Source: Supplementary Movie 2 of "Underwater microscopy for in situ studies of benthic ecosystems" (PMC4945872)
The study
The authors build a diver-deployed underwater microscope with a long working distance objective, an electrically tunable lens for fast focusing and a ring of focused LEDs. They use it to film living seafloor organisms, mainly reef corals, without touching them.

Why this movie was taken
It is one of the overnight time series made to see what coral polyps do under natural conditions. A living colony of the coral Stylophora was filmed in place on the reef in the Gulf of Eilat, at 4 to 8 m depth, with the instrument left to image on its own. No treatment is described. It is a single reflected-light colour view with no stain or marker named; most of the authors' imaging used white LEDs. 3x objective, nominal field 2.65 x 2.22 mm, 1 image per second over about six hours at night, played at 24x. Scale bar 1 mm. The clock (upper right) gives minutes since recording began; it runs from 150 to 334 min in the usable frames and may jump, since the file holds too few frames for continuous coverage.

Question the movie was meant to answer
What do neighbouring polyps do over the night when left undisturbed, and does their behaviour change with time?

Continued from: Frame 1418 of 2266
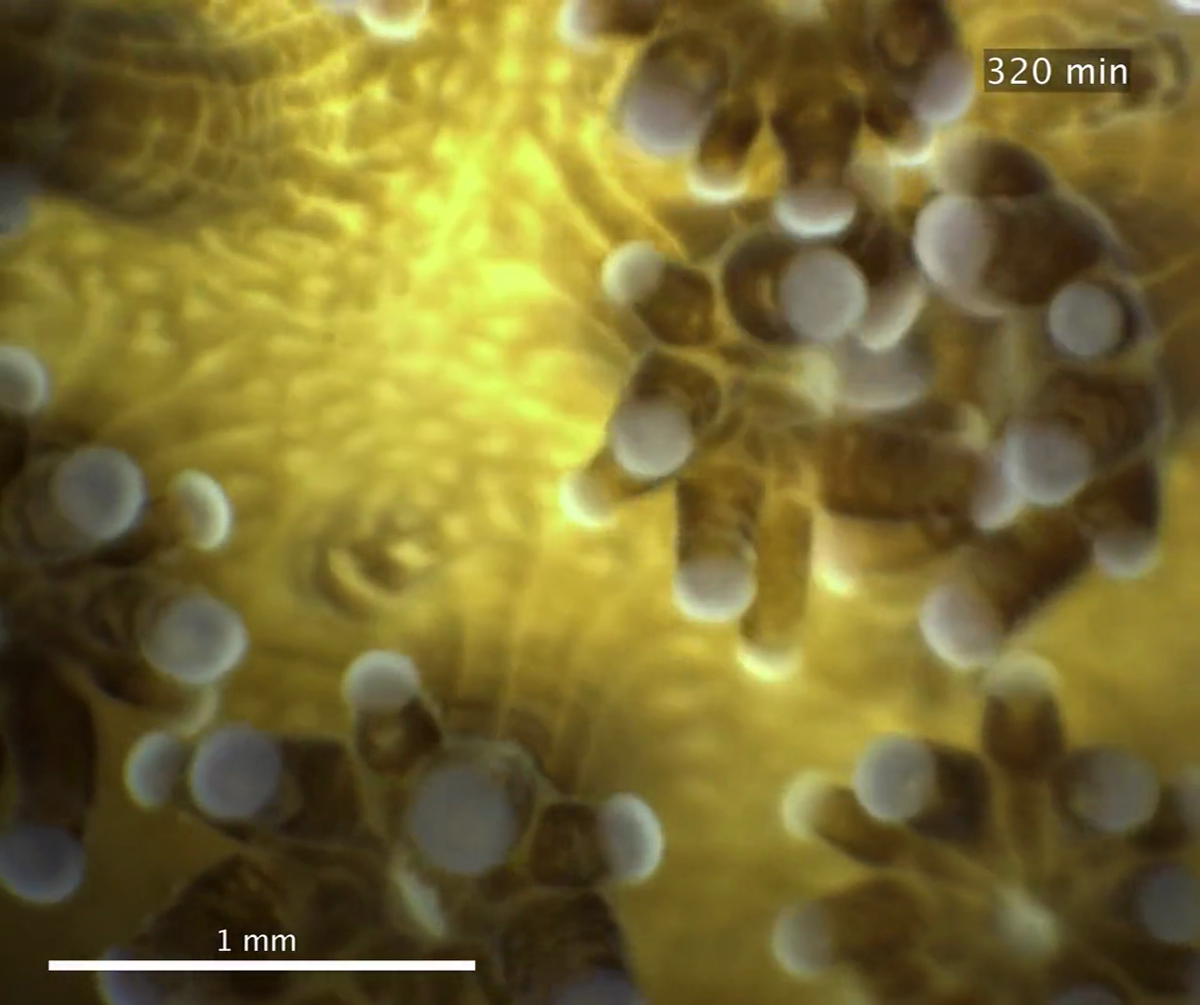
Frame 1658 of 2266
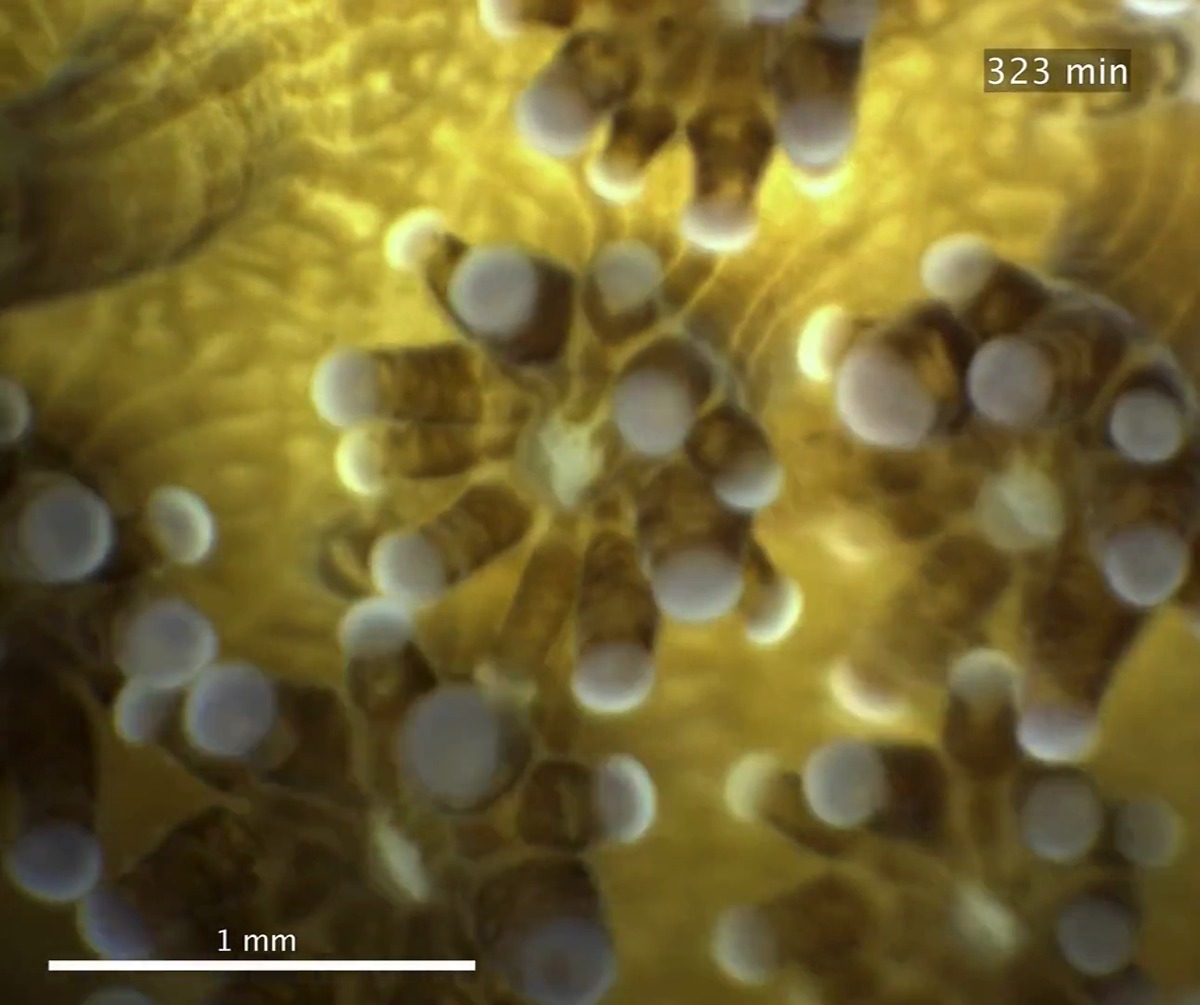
The central and right-hand polyps complete their bout in about two to three minutes, giving the best evidence yet for mouth-level contact. By 321 min the central polyp is bowed so far that its column lies bare, mesentery lines stretched along it, and the two crowns interlock into one ring around a shared pale area. At 322 min two pale mouth regions face and nearly adjoin each other; about 40 s later they lie side by side, and by 323 min both polyps have parted. The central polyp then tips slightly past upright, away from its partner.

Both mouths stay broad and pale afterwards, unlike the lower polyp's slit, as happened after earlier separations. Each has probably everted its mouth lips or holds mucus or food. In the authors' lab film of Artemia-fed *Stylophora*, a neighbour bows over with the same ridged column and presses crown to crown over held prey, so food sharing would fit, although no material visibly passes here. A small dark body, probably a tiny animal, sits behind one of the central polyp's far-side acrospheres for several seconds in minute 322, then is gone; it is not seen carried to the mouth.

Midway, the upper-left neighbour bends down toward the left-edge polyp while the lower polyp tilts away; both movements reverse within about a minute. The central pair stays joined throughout, so control remains local.

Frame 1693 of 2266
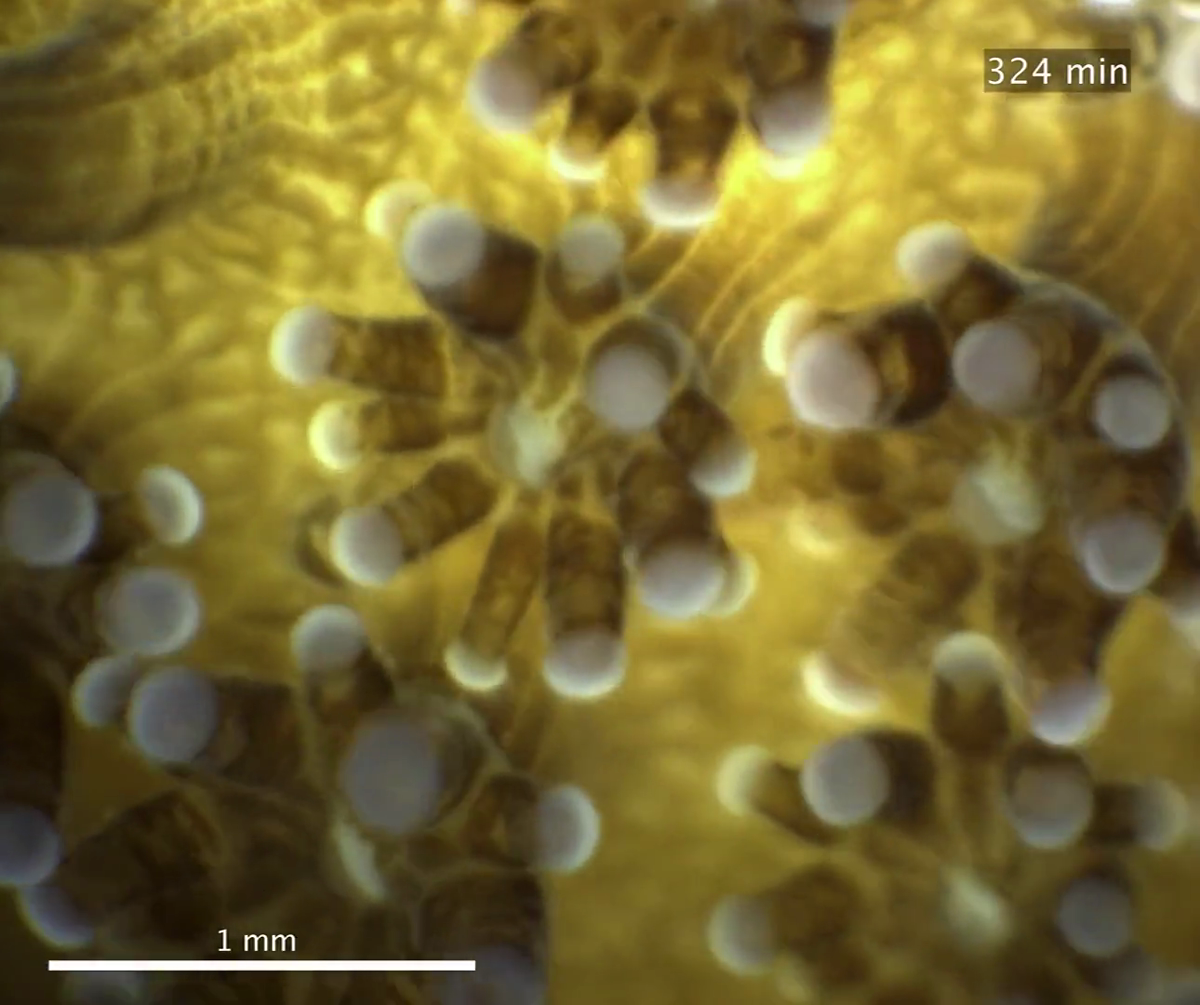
The central and right-hand polyps stay apart and upright after their bout, so the straightened posture is a stable rest state rather than a pause before rejoining. Over roughly half a minute the crowns sway back and forth almost together while the gap between them hardly changes, which fits passive rocking by surge of water-filled columns, unlike the fast, one-sided swing that began the bout.

Both mouth regions remain broad, each with an irregular bright core inside a more translucent rim, while the lower polyp keeps its slit. The swelling thus outlasts the contact, as expected if the lips or upper pharynx stay everted, or if mucus or food is held there. No material visibly leaves or enters, so exchange remains unproven.

The central polyp's lower tentacle draws clear of its neighbour's, a small independent adjustment. Mesentery lines still show along its outer flank, so a slight tilt persists without drawing in another partner.

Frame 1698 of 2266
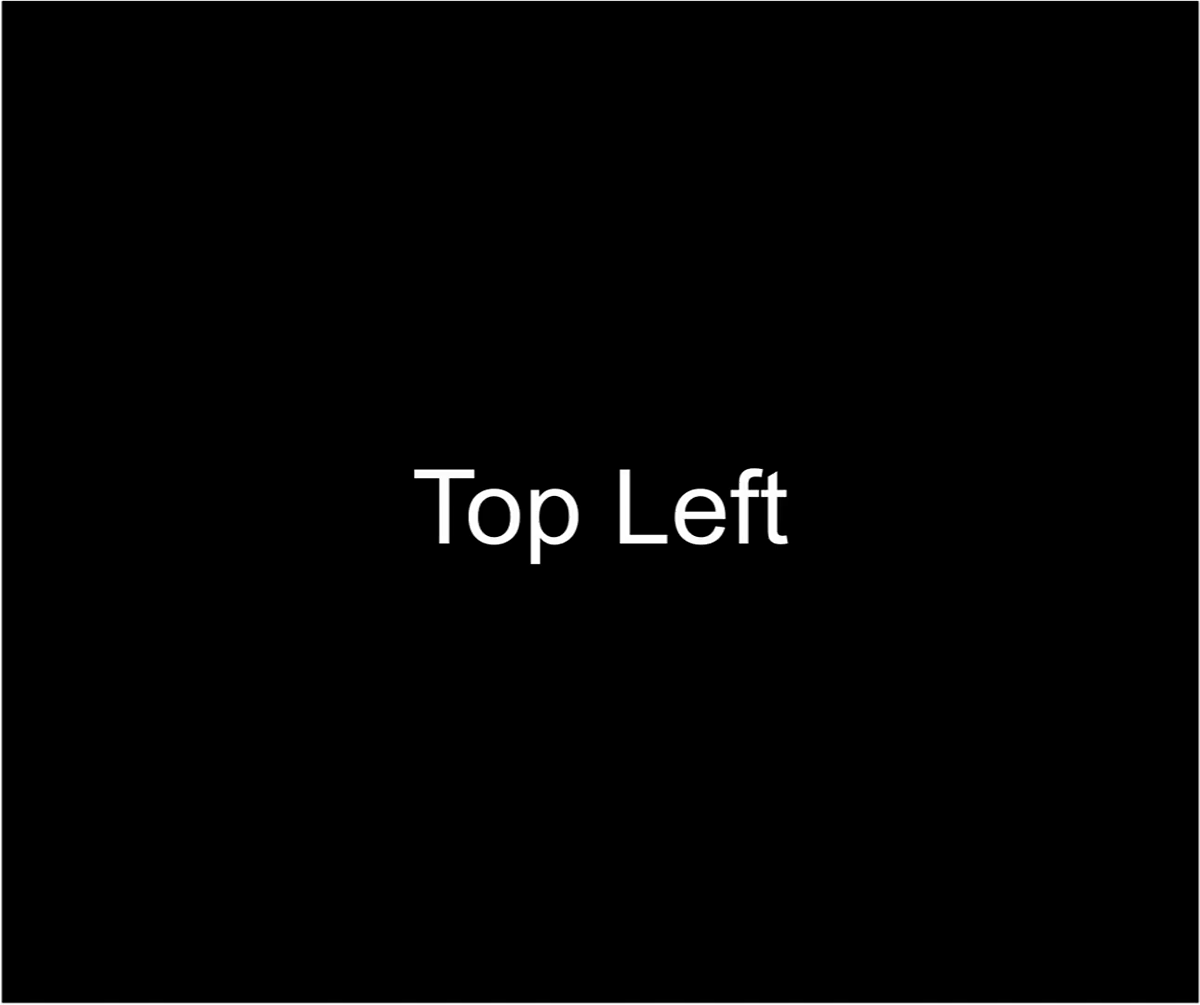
The colony cannot be followed here, because a third title card, "Top Left", replaces the living view; the polyps have not withdrawn. When last seen at 324 min, the central and right-hand polyps were upright and apart, both still with broad, pale mouth regions, so how long that swelling outlasts contact is left unseen.

The earlier cards each preceded a bout at the named site, so this one probably announces another in the upper left. Just before the cut, a brown patch there bore fine parallel lines like those on stretched columns elsewhere. It may be the flank of a polyp already bowed out of view, though its crown cannot be seen. The upper polyp's nearest tentacles were spread, without obvious contact with the central polyp. A bout there would show that bending is widespread among these polyps, but selected clips still cannot tell us its frequency or trend through the night.

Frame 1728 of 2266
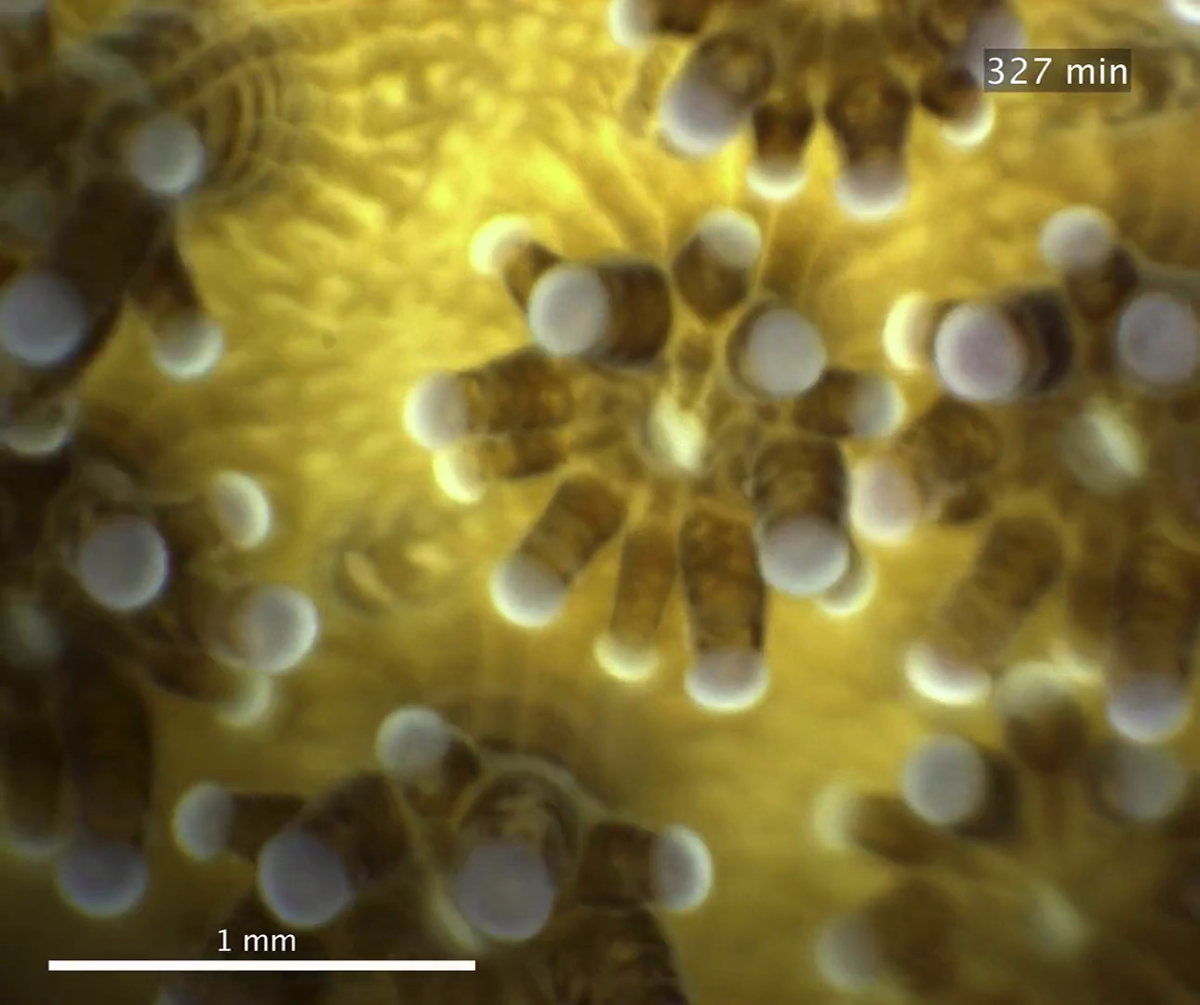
The colony is still expanded at 327 min, and the bowing now lies at the upper left, as the card suggested. The upper-left corner polyp has its mouth out of view and its tentacles gathered toward the left edge. Fine curved lines, probably mesentery attachments, mark its exposed flank, and ridged coenosarc lies bare between it and the central polyp. The clock jumped about three minutes, so the start of this bend is unseen, and no partner can be confirmed among the crowded tentacles at the edge.

The central and right-hand polyps stay open and apart. Their mouths have shrunk to compact pale slits, the central one still with a bright core inside a translucent rim. The swelling after their bout was therefore largely temporary, fitting lips drawn back in, or mucus or food swallowed. The lower polyp also tilts, its mouth mostly hidden, so a weak shared current could contribute, although the upright central pair favours local muscle control.

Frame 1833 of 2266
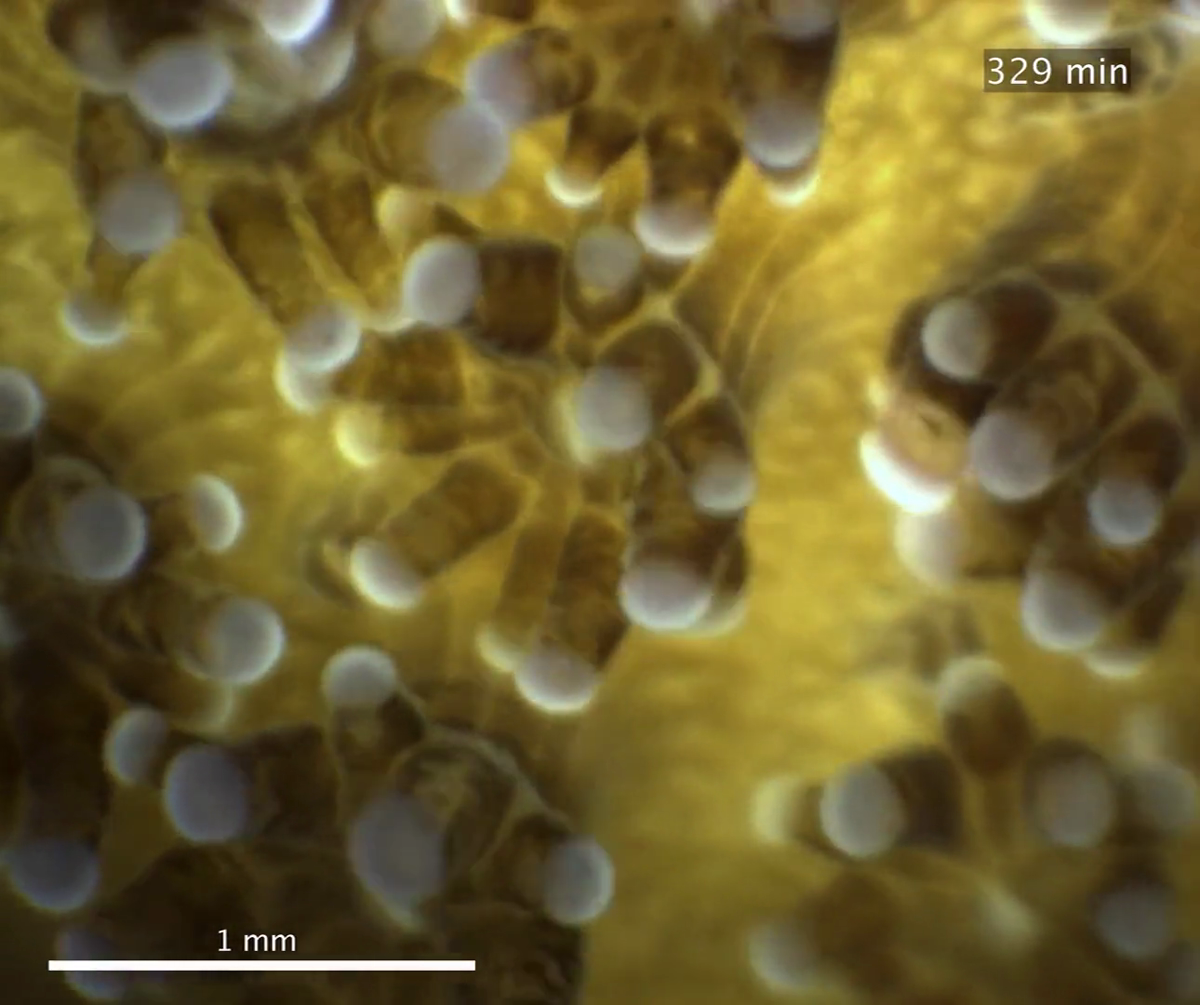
The right-hand polyp makes the most feeding-like move so far. About halfway through minute 328, within about 3 s, it bows, exposing its upper flank, and folds in the tentacles nearest the central polyp. Its mouth, a slit just before, is drawn out into a broad, pale, translucent lobe reaching toward the folded tips. A tentacle pressed to an everting mouth is how corals typically take in food, though no prey can be made out; a reaction to touch remains possible. One folded tentacle shows a pinkish zone beside its acrosphere, probably a neck poor in algae. The polyp stays folded, while the lower-right polyp stays open, so the response is local.

Late in the same minute the upper-left polyp reverses its bend. It had bowed so far over the edge that only its line-marked flank remained in view; then, within about 3 s, its crown returns and long tentacles meet or overlap the central polyp's. The central polyp tilts toward it, partly hiding its mouth, so a bout between them may be starting. Surge contributes, since several crowns swing the same way just afterwards, but the upper-left polyp's far larger excursion favours muscle.

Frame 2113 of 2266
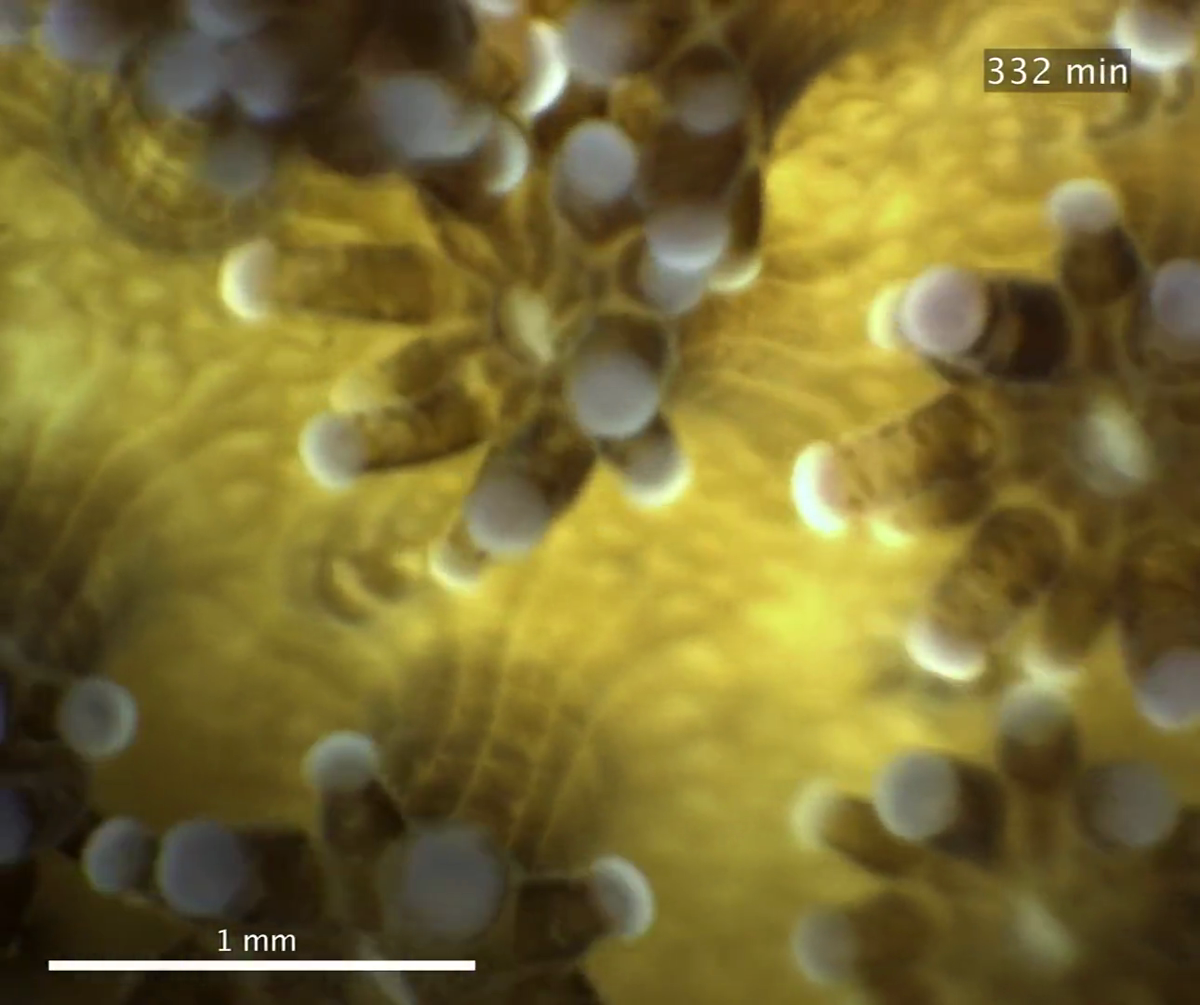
The upper-left and central polyps meet only in passing at 329 min, then make a closer approach. Their first meeting wavers and ends in about 45 s: the upper-left crown withdraws toward the upper polyp, leaving its line-marked column domed beneath it, and the central polyp leans the other way until its upper column lies stretched. During minute 330 the upper-left crown comes back, close to the lens, and early in minute 331 the central polyp swings to it within several seconds, its tentacles crowding against that crown and its opposite flank bare. The lower and left-edge polyps meanwhile tilt away, exposing mesentery lines and coenosarc. These opposed directions again favour each polyp's own muscles over surge. During minute 332 the central mouth, still pale, turns back to the lens as the upper-left polyp tips away again; mouth contact cannot be confirmed.

The right-hand polyp unfolds gradually. At 330-331 min tentacle tips still rest against a broad, pale, irregular mouth region, and by late 332 min it is an open rosette with that mouth narrowed to a bright slit in a translucent rim. A fold lasting two to three minutes, with the mouth everted and then closing, fits swallowing something small, although no prey was resolved.

